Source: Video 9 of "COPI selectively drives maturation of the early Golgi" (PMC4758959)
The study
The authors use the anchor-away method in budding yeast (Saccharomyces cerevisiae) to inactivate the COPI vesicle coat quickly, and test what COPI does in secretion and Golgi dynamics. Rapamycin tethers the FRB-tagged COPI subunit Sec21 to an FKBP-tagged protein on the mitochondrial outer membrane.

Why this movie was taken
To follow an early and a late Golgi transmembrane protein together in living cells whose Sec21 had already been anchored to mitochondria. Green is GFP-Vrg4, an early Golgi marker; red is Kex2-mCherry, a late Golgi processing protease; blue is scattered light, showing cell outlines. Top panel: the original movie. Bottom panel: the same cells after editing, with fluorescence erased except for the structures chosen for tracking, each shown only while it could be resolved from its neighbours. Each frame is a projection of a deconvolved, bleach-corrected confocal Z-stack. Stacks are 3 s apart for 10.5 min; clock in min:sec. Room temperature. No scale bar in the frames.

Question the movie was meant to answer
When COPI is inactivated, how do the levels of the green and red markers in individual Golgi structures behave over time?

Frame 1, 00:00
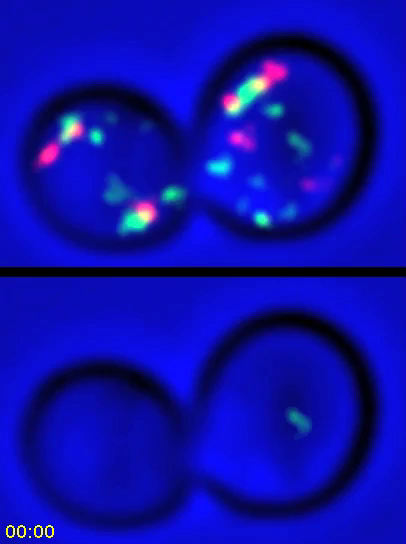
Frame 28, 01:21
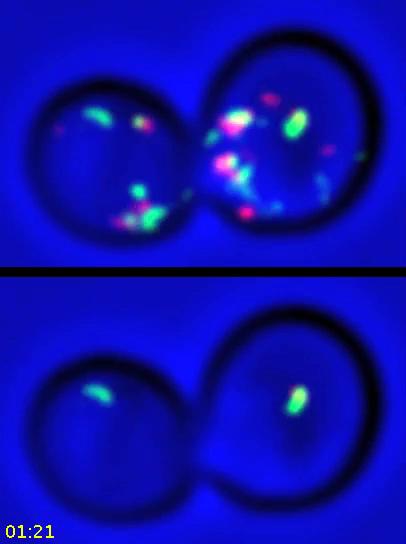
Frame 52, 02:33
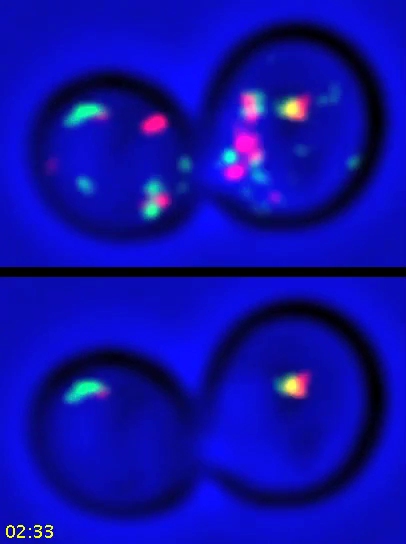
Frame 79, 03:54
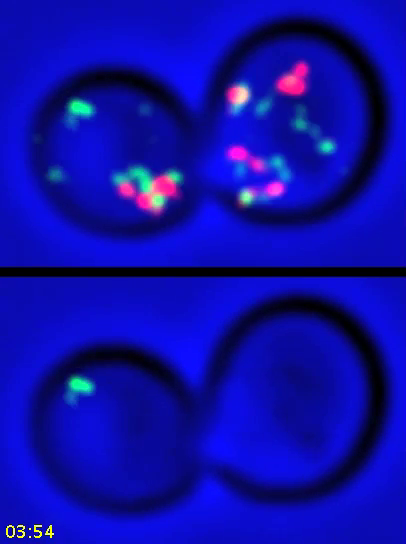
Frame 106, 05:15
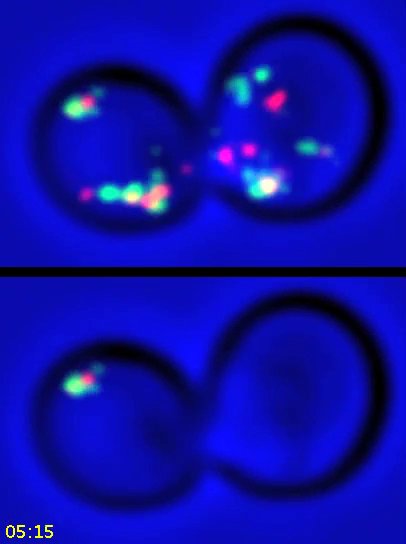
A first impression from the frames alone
A long Vrg4 strand appears to link the tracked body to a neighbour while that neighbour changes identity. Frames: at 01:30 a thin Vrg4 signal stretches from the tracked body toward the mixed neighbour; the edited panel keeps only the tracked end. The neighbour was Vrg4-only at 01:12, is mixed at 01:30 and is nearly pure Kex2 by 02:06. Known: tubules between Golgi elements have been proposed in several systems, but yeast cisternae are usually treated as separate. Inference: Vrg4 could leave the maturing body through a transient tubule into the Vrg4-retaining body, giving a COPI-independent exit. A fast small carrier smeared during the stack, or unrelated overlapping spots, could look the same.

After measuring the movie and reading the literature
A brief strand between two Golgi bodies
In one yeast cell whose COPI coat had been disabled, a thin thread of an early Golgi protein appeared for about three seconds to join two Golgi bodies, but the measurements do not show that protein flowed along it.

When COPI is tethered to mitochondria, yeast Golgi bodies tend to keep the early protein Vrg4 while the late protease Kex2 comes and goes. The reader proposed that Vrg4 escaped from one body to another through a thread. The test that would settle continuity needs the raw Z planes, which are not available. The test of transfer could be run, and it went mostly against the proposal.

What is seen is one event in one cell. At 01:30 an even green ridge, no wider than a blurred spot over most of its length, spans about 1.2 µm between the two bodies. It contains no Kex2. Three seconds later only a taper on the tracked body remains; in frames 29, 30 and 33 the gap is at background. The published Figure 11C prints the same frame.

The neighbour held Kex2 by frame 28, before the thread, and was mostly Kex2 by frames 35-36. Its Vrg4 was 37 units before, 65 during, and 14 afterwards. The tracked body's Vrg4 rose from about 49 to 96, but had been 94 before a fall at frame 27. In favour of transfer, no window elsewhere in the trace shows so large a rise (0 of 96), and whole-cell scaling lets it start slightly earlier, at frames 33-35. Against it, there is no clear gain during the thread, and at frame 36 the new signal lies on the side away from the neighbour: 2 to 51 there, 47 to 51 nearer the neighbour. The edited panel also left out a left-hand spot earlier that may later be counted. I put drainage at 0.06.

The thread may still be real. I favour a brief extension of the tracked body at 0.5, mainly for the taper. A moving carrier is a serious rival, since 14% of nearest-spot steps are as long as the gap; overlapping spots are another. The neighbour's change may be slowed ordinary maturation: a later preprint found partial COPI inactivation lengthens Vrg4 residence from 94 to 140 s without stopping departure. Residual COPI was not measured here.

No other movie gives a clear repeat (0 of 3). More strand-like hits occur with COPI anchored than in Video 8, but many are spot chains from one cell pair per condition.

The source paper suspects exchange between compartments but leaves the route open. Ishii et al. note occasional tubular connections between yeast cisternae. What remains new is one uncertain example; membrane continuity, cause and flow are untested.

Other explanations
1. Small carrier or spot moving through the gap during the stack, about 0.28. For: large spot displacements between frames are common. Against: the taper still attached in frame 32.
2. Chance overlap of two or three spots at different depths, about 0.22. For: many automatic hits are spot chains, and 11 px blur merges close spots. Against: even ridge, and gap at background in frames 30 and 33.
These two and the real structure (0.5) are alternatives for the strand.
3. For the neighbour's loss of Vrg4: ordinary or slowed maturation with residual COPI, or adjacent green and red elements separating, together about 0.7. For: Kex2 precedes the strand; partial COPI inactivation by ribosomal anchoring lengthened Vrg4 residence from 94 to 140 s without abolishing departure. Against: the movie was presented as anchored COPI with persistent Vrg4; residual COPI was not measured here.
4. Repeated or spliced frames: none found by difference test, and the published panel shows the same frame. Rejected.

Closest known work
Nearest: PMC5047698 (passages read), Ishii et al. 2016. Same: says tubular connections between yeast Golgi cisternae are sometimes seen (citing 2006 and 2010 work I did not open). Differs: not a bridge seen with anchored COPI beside a body changing identity; its COPI-depleted cisternae moved less. What is left as new is one uncertain example in that setting.
PMC6504898 (passages read), Kurokawa et al. 2019: contact and separation as possible temporal continuity; cites tomographic interconnections (Beznoussenko 2016, not opened).
PMC12458367 (passages read), 2025 preprint: partial COPI inactivation slows Vrg4 departure; no bridge in the passages read.
PMC10950332 (passages read): Vrg4 tubular patterns after BFA are ER; no matching bridge found in the passages read.
PMC4758959 (source, passages read): suspects exchange, route unresolved.

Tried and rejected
- First strand detector found nothing and also missed frame 31; its null was discarded. The revised one finds frame 31.
- Rate comparison: 16 of 211 frames (anchored) versus 5 of 211 (Video 8), Fisher p=0.023; 19 of 2,044 versus 5 of 2,936 spot pairs, p=0.0002. Not used: one cell pair per condition, non-independent frames, 3 s versus 2 s intervals, thresholds set on frame 31, many spot chains.
- Persistence of the hits: gap brightness in adjacent frames varies widely and often reflects crowding, so it does not identify tubules.
- Edited-panel gain as proof of transfer: rejected, since the gain appears on the far-left side and the edited region changes what it includes.
- The authors' cut of the strand near x=124 in the edited panel is a segmentation choice, not evidence of a break.

